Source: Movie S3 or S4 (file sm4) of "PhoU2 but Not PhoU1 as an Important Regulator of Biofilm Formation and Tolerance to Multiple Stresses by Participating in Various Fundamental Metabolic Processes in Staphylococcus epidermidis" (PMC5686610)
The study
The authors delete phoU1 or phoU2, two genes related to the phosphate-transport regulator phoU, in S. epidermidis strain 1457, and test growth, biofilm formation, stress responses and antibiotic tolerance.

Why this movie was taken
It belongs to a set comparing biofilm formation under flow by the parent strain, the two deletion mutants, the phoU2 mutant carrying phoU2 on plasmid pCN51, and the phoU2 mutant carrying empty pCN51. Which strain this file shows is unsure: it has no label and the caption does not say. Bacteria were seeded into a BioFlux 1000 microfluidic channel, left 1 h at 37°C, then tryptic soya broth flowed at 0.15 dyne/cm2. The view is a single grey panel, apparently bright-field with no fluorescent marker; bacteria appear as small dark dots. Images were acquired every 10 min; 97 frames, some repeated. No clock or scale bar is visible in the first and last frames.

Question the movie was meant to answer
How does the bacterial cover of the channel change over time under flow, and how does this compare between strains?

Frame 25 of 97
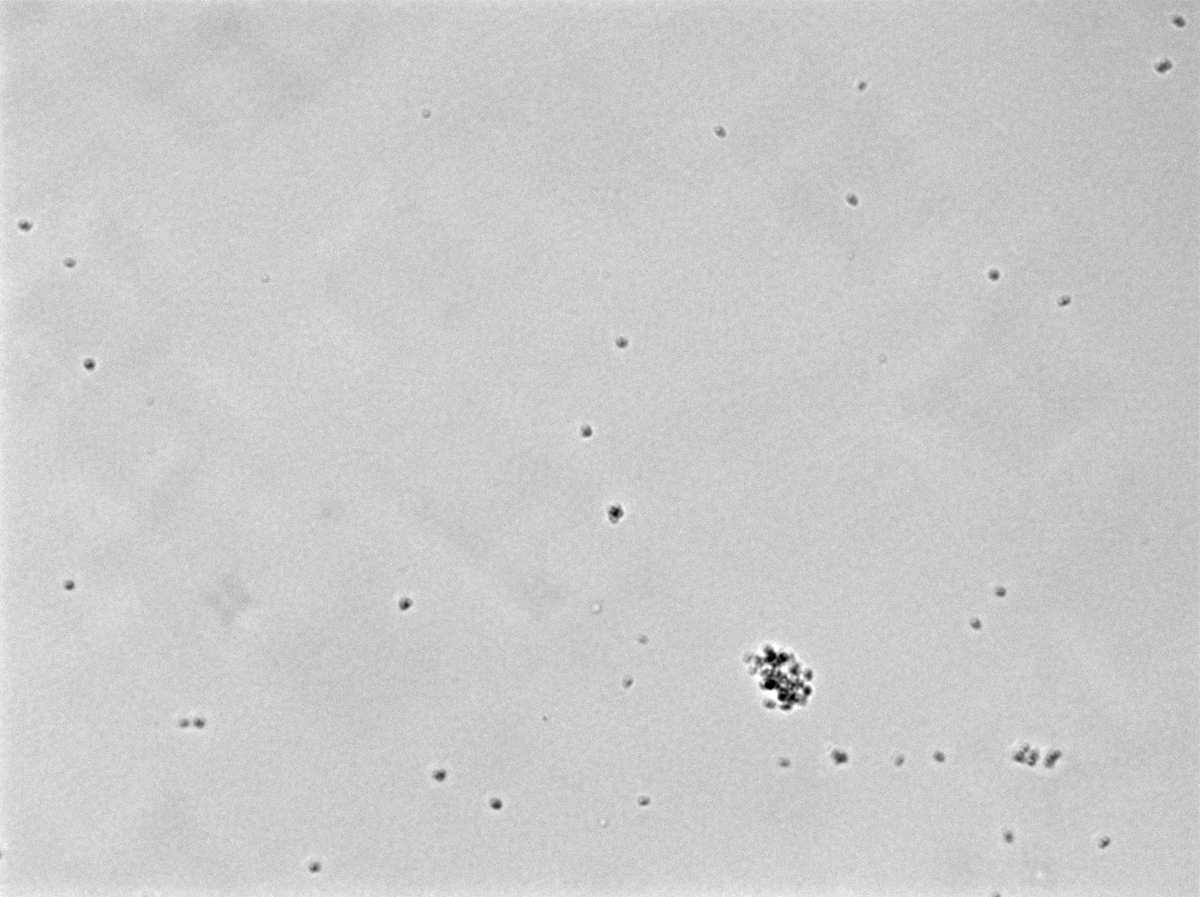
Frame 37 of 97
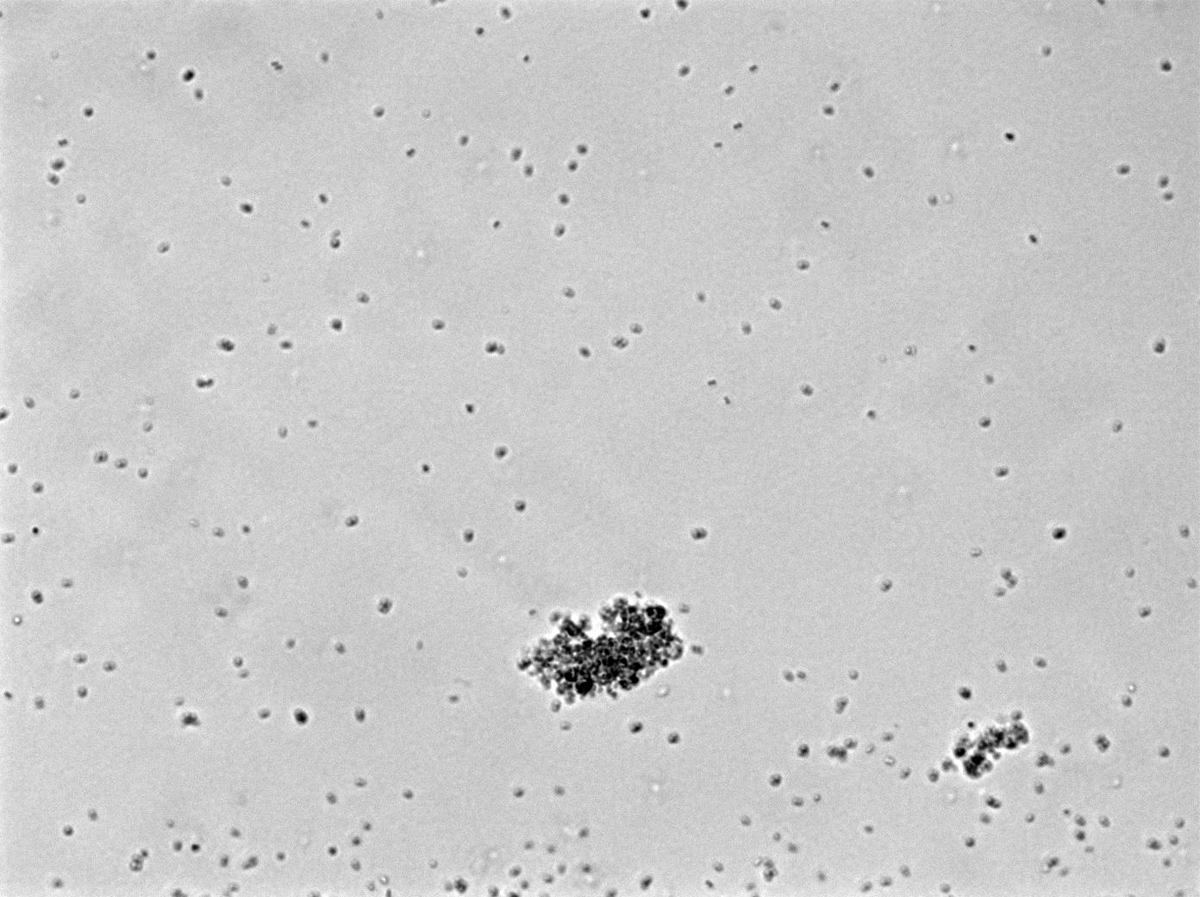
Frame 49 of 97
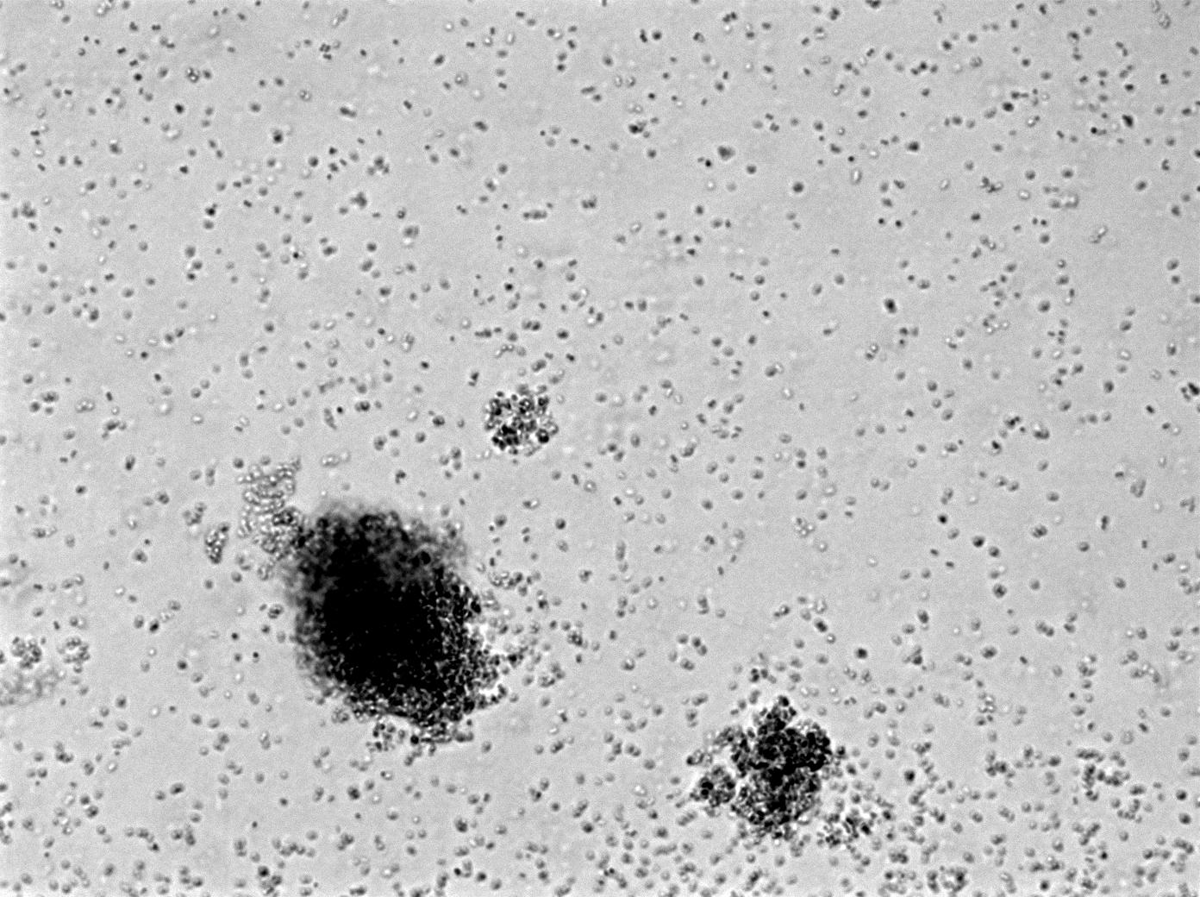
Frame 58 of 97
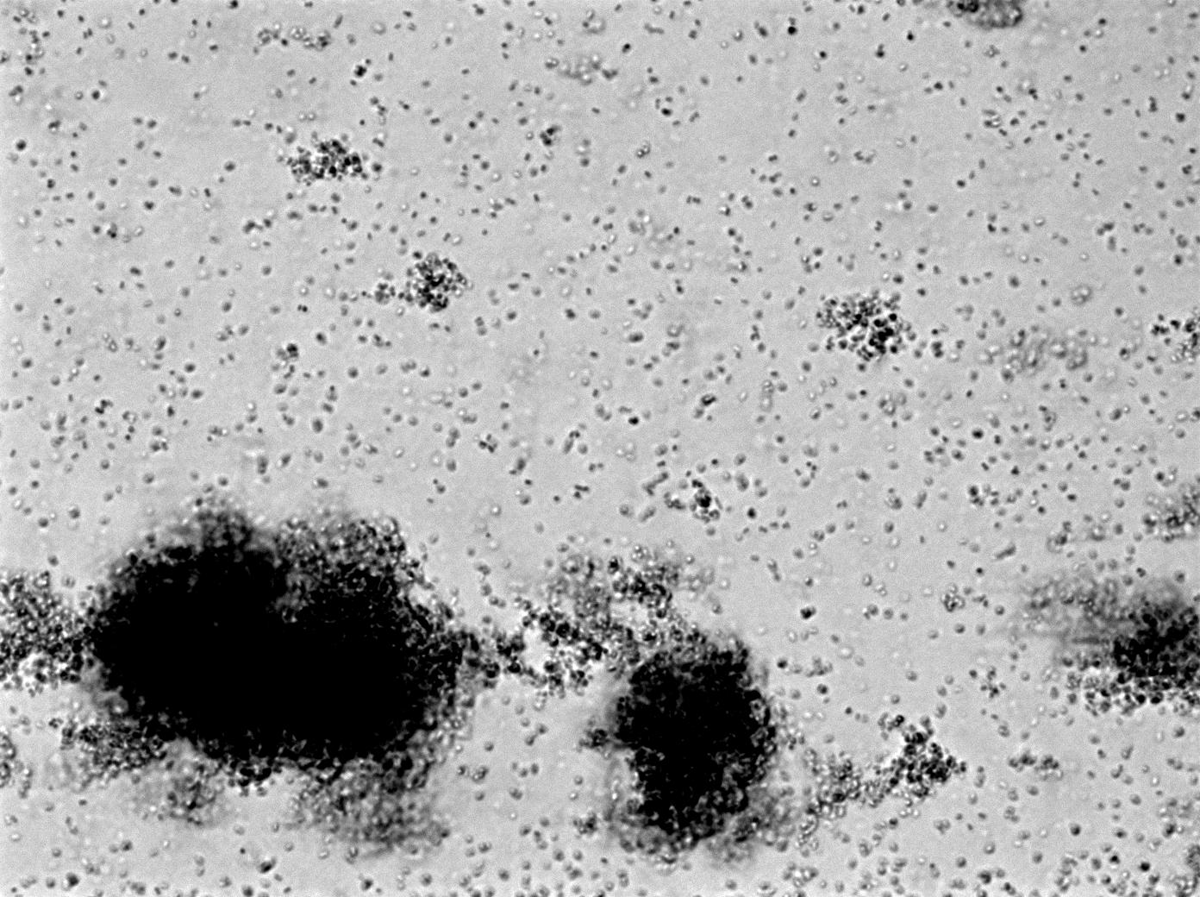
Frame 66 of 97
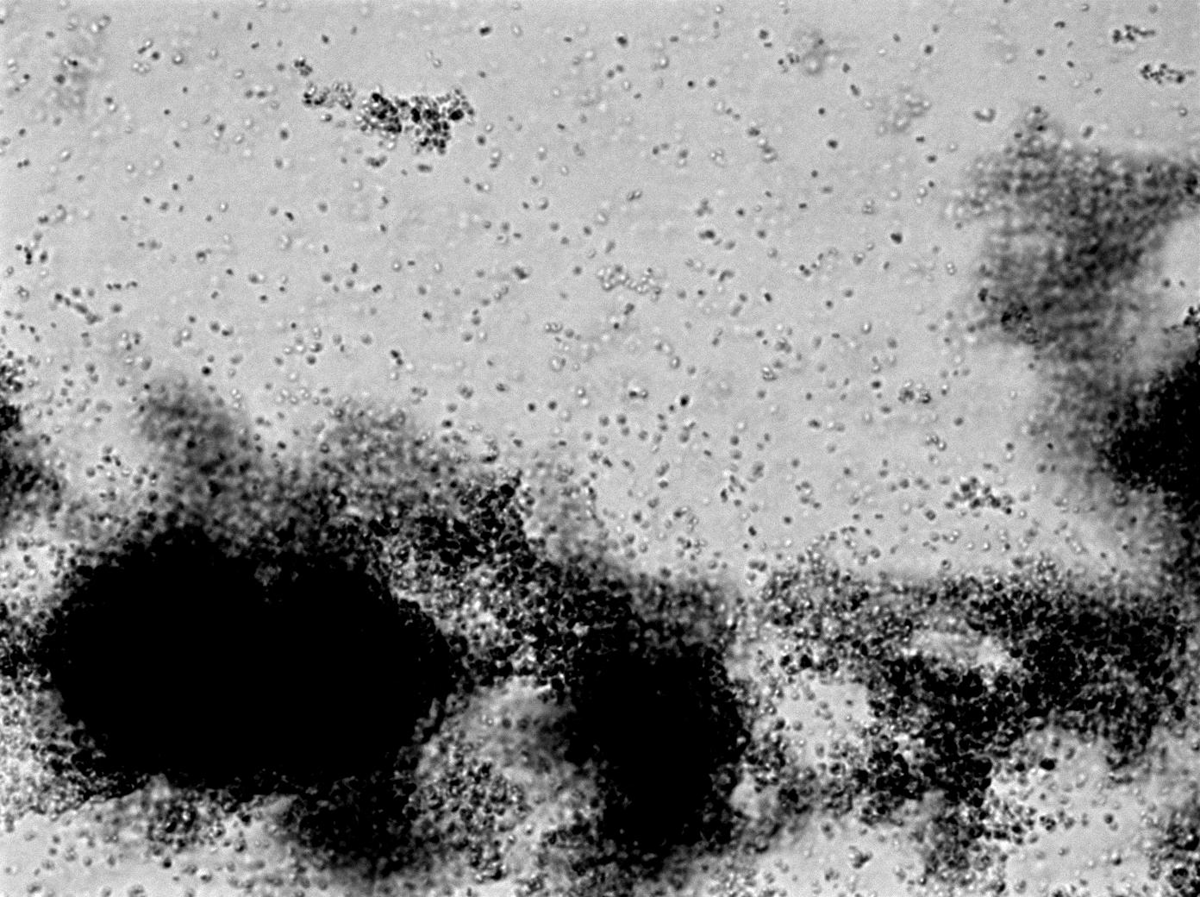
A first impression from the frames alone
Whole colonies travel downstream asynchronously, then lock in place. Seen: while growing, the main colony moves by a bit under half the field length and the second by roughly a third, both downstream, and both almost stop around frames 61-66. They take turns: the main advances in frames 25-36 while the second barely moves; the second advances in 37-44 while the main nearly stops; the main then lurches in 47-50. No dense trail of cells is left behind the main colony. Inference: taking turns argues against common flow pulses and for local failure of floor bonds, with sliding or rolling of a cohesive body. The arrest coincides with bridging between colonies and filling of the net, suggesting that linkage or crowding creates anchorage. This adds colony migration and maturation-dependent arrest to the usual attach-and-grow picture.

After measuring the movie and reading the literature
Flow drags whole bacterial colonies in jerky steps
In this movie two Staphylococcus epidermidis colonies shifted and turned downstream in uneven steps before settling, which resembles the colony rolling already reported for the related S. aureus.

First, what could not be shown. No test of bond chemistry or of cutting links exists; frames 10 minutes apart cannot separate rolling from sliding; and linkage between colonies does not explain why they stop in one of the two cases.

What is seen: 2 of 2 colonies tracked move downstream as they grow. Nearby floor cells and marks stay within 2-5 px to frame 40. Step by step, the main colony's displacement sums to 430 px in frames 22-50 and the second's to 234 px in 31-52. The quality of that evidence varies. The internal cell arrangement is matched strictly in 18 of 28 main-colony intervals and 10 of 21 second-colony intervals, but these are mostly small steps, totalling 115 and 35 px. The largest steps are moderate matches, failed matches, or outlines of a colony too dark to resolve. Travel is therefore firm; rigid transport during the big lurches is inferred from continuity.

In-plane turning is clear for the main colony in frames 23-27 (36 degrees, four secure steps) and visible for the second in 36-38 (76 degrees, two moderate steps). The later 88-degree turn of the main colony is not secure, because other angles fit as well. Pivots lie near the margin in three estimates and far outside in one, so tethering is a guess.

"Taking turns" holds loosely for frames 31-44, but the second colony also moves 60 px during the main colony's lurch, and step sizes are uncorrelated over 19 intervals. That test is weak, and at 38-39, 43-44 and 46-47 both colonies step more than in neighbouring frames, so a shared trigger remains possible.

Arrest is not simultaneous. The main colony's upstream edge is nearly still from frame 53; the second stops at about 59, when bridging material arrives. After frame 66 dark cores merge and individual motion is untestable. The claim of no trail is also unsettled.

Three hand-picked clumps in sm2 and sm3 creep too, beside fixed marks. Turning and arrest were not measured there; sm1 was not tracked, and sm5 is unfocused.

Fig. 6, the passages searched and the supplement do not describe the motion. The nearest opened paper reports S. aureus structures shedding cells and rolling downstream in the same device. A 2005 paper titled on rolling migration could not be opened. The best reading is passive dragging of weakly attached colonies: real, and a new instance of a known behaviour.

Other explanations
1. Stage drift: against, fixed marks to frame 40; later, the two colonies' unequal steps. <0.02.
2. One-sided growth and shedding: against, pattern and upstream edge move in frames 22-50. For, after frame 50 the upstream edge moves only ~34 px while the left side keeps spreading. As main cause before frame 50, 0.05; after frame 50 it is the main part for the main colony.
3. Common flow pulses: no correlation in 19 intervals, but the test is weak, uses 3 poorly matched steps (main 27-28 lies outside; second 38-39 and 43-44, main 48-49 lie inside), and had no positive control. At 38-39, 43-44 and 46-47 both colonies step more than in neighbouring frames. 0.2 as a contributor.
4. Break-up, tumbling or partial replacement during the ambiguous steps: cannot be excluded for main 27-28 and second 38-39, 43-44; size and position continue. 0.15.
5. Pushes from arriving clumps: material lands near the second colony at 56-59. 0.3 for those steps only.
6. Active motility: staphylococci have no known motor for it and net travel is downstream. <0.02.

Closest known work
Nearest opened: PMC6637047 (passages). S. aureus in the same BioFlux 1000: at 0.45 dyne/cm2 smaller structures "tended to shed cells and roll downstream"; at 0.6 some towers stay and others do not anchor. Same: staphylococcal clumps carried along the floor. Different: species, shear (0.15 here). Left as new: stepwise tracking of 2 S. epidermidis colonies with in-plane turning; no such tracking was in the passages I read.
PMC1082509, Rupp, Fux and Stoodley 2005: tried, not in the open collection. Its title names "rolling migration" of S. aureus biofilm; contents unchecked and may cover this.
PMC5974025 (opened, passages): Acinetobacter clumps stacking behind fixed clumps in flow; capture, not travel.
PMC8352988 and PMC8481357: abstracts only; simulated biofilm migration, and self-propelled Flavobacterium microcolonies.

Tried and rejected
Against my reading: strict pattern matching covers only 115 of 430 px (main) and 35 of 234 px (second); the main colony's big lurch and 88 deg turn are outline-based and ambiguous, so my earlier claim of a rigid 88 deg turn is withdrawn.
Alternation test: no correlation; circular-shift comparison at zero lag 0.15, inside the -0.41 to 0.32 spread. Low power, no positive control.
Pivot fits: one of four usable estimates lies far outside the colony.
No trail: not settled. Swept-path density exceeds both comparison rows at frames 36 and 43 (14.6 against 5.2 and 6.3), is below both at 30, and lies between at 34, 49 and 51; floor density also rises toward the lower edge.
Centroid tracking: biased by merging and shed cells. Background registration fails from frame 47. After frame 66 cores merge and saturate, so arrest to frame 97 is not testable per colony.

